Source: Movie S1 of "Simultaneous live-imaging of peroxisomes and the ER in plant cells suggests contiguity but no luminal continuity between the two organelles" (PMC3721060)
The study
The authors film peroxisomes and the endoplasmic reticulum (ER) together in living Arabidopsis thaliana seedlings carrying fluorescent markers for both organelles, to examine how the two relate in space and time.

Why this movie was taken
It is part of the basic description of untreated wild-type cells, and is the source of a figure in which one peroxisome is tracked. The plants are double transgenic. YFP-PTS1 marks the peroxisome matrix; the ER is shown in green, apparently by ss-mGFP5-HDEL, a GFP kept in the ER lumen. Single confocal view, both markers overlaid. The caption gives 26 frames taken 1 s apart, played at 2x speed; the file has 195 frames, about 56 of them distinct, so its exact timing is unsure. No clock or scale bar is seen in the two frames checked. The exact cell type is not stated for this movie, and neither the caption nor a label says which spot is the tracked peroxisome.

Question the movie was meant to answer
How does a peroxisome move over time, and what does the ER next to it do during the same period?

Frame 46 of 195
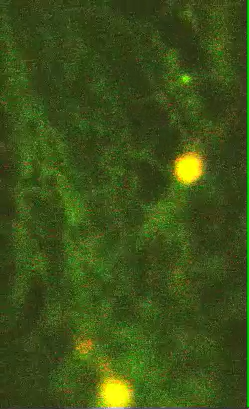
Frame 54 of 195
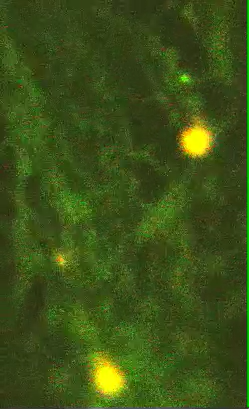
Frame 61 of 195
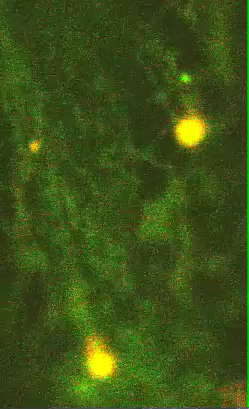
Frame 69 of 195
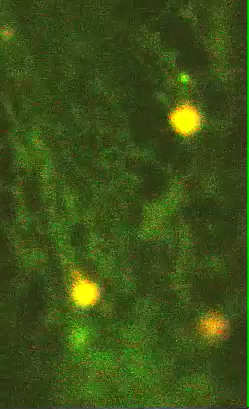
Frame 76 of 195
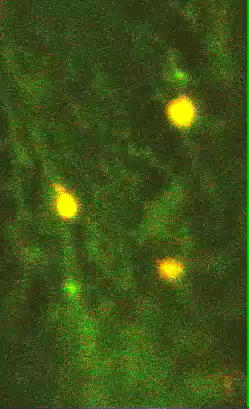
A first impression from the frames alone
A tiny peroxisome and a compact ER body reach nearly the same top speed on one route, while the large peroxisome is slower. Seen: if identities hold, the small matrix-marker body accelerates and then makes two nearly equal steps of about four round-peroxisome diameters per capture (frames 54-69). The compact ER patch later makes two similar steps of slightly under four (frames 76-91) along almost the same line. The large neighbour peaks at about three and then settles nearer one and a half to two. Inference: two different organelles sharing a plateau speed suggests a limit set by the route (shared actin cable, myosin class or local stream), with the larger peroxisome held back by drag, tethers or fewer engaged motors. This gives a simple reason for the overtaking that needs no special ER-peroxisome link.

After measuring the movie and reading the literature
Two small bodies briefly take equal steps
In one plant cell a tiny peroxisome and a small ER-marked dot each made two steps of nearly equal length along one strand, but the dot was slower before and after and one of its steps is uncertain, so a shared speed limit is not shown.

Cause cannot be tested here: actin is unlabelled, captures are 1 s apart by the caption, and there is one pair of bodies with at most two fast steps each.

Peroxisomes and ER in plant cells move along actin with myosin XI, in runs broken by pauses. The first reader proposed that a tiny peroxisome and a compact ER patch share a top speed set by their route, with a large peroxisome held back.

The quoted steps are there. In 26 evenly held captures the tiny body steps 90, 117 and 116 px, the green patch 110 and 117, on one heading and nearly one line. The large peroxisome peaks at 91, then makes 44-56. A static spot wanders about 1 px.

The rest of the tracks weakens the claim. As linked, the green patch moved at half the large one's speed just before (46 against 91), and at about its speed just after (54 against 53), the last point being at the image edge. A check of all green peaks shows that a second peak stays at the patch's old place when the 'fast' patch appears. Its first fast step may therefore join two objects; only 84→91 is well isolated. That doubt also touches the earlier comparison.

Carriage by moving ER is not supported. Over the whole route texture matches at zero shift (0.69), not at 100-120 px, where a 20% implant shows. In a narrow lane the correlation is a broad 0.15-0.19 with no peak, so a thin stream is less firmly excluded. The size trend goes the claimed way but is not established (rho -0.57, p 0.18, seven peroxisomes; adding the patch gives p 0.047 with doubtful links). In Movie S2 one pair on one strand moved unlike; Movie S5 cannot test it.

How odd is the match? Random pairs agree this well in 6-10% of cases; here 1 of 28 pairs does, and it was selected. Incidental agreement among ordinary runs is my preferred reading, about 65%; a motor ceiling in unbroken runs remains possible, about 25%. Raster timing might compress fast steps, but I found no scan rate.

The paper marks another peroxisome in this movie (Fig. 1A-C), stresses that no two move alike, and gives 4 ± 1.5 µm/s; these steps are 3.3 or about 5.3 µm by the figure's two inconsistent scales. Shared organelle speed profiles are published (PMC4591342), and small ER-aligned vesicles as main XI-K cargo (PMC3432474). What is new is only this one unreported, insecure pair.

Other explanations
1. Shared motor or cable ceiling, reached only in unbroken runs (about 25%). For: top steps match, same line. Against: two steps per body at most, one green step doubtful, green slower before and after, unlike speeds in the one Movie S2 pair.

2. Local stream carrying both (about 10%). Over the whole route the ER texture correlates at zero shift (0.69), not at 100-120 px (0.006-0.02), and a 20% implant gives 0.21. In a 16 px lane on the line itself the result is weaker: 0.15-0.19 at every shift from 60 to 125 px, with no peak at 115; a 20% implant gives a peak of 0.43. The whole-route curve also rises to 0.087 ± 0.031 at 150 px, unexplained, and a side lane gives 0.11 ± 0.04 at 105. Fluid without ER signal is untested.

3. Large peroxisome held back by drag or tethers: not established. Peroxisome size against top speed, rho -0.57, p 0.18, n = 7; with the green patch added, rho -0.71, p 0.047, n = 8, using some ambiguous links. The trend is in the claimed direction.

4. Artefact. The tiny body's links look secure (only small yellow body in view, straight path). Green link 76→84 may be false. Raster timing could compress fast upward steps by up to ~30-40% if the scan takes most of 1 s; no scan rate found.

5. Special ER-peroxisome link: not needed, not tested.

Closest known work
Nearest: PMC4591342 (opened, passages): in N. benthamiana, Golgi, mitochondria, peroxisomes, vesicles and an inert tracer share a velocity profile (means 0.6-1.5 µm/s); MyoB compartment ~3 µm/s; Arabidopsis streaming up to 4 µm/s cited. Same: different bodies sharing speeds. Differs: population means, no ER patch, no pair on one strand. Left as new: only one unreported pair with two fast steps each, one link doubtful.

PMC3721060 (opened, source): variable peroxisome speeds in this cell type of experiment; another peroxisome tracked.
PMC13680970 (opened, passages): boosting ER movement affected Golgi and peroxisomes, not mitochondria, arguing against general ER-driven flow; perturbation, not paired tracks.
PMC3432474 (opened, passages): XI-K sits mainly on small motile vesicles, many with an ER subdomain, rather than larger organelles; no peroxisome speed match in what I read.
PMC2504477 (opened, passages): peroxisome highways on actin cables, mean maximal speed 2.5 µm/s in onion.
PMC13012880 (opened, passages): several organelles tracked together; no matched ER bodies in what I read.

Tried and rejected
Uneven frames: rejected. Stage drift: rejected, static spot within 1.4 px over four intervals. Bulk ER movement: no peak over the whole route, weaker test in the narrow lane. Size-speed law: not established, trend in the claimed direction. Repeat in Movie S2: not found in one pair. Unique green links: not confirmed for 76→84.

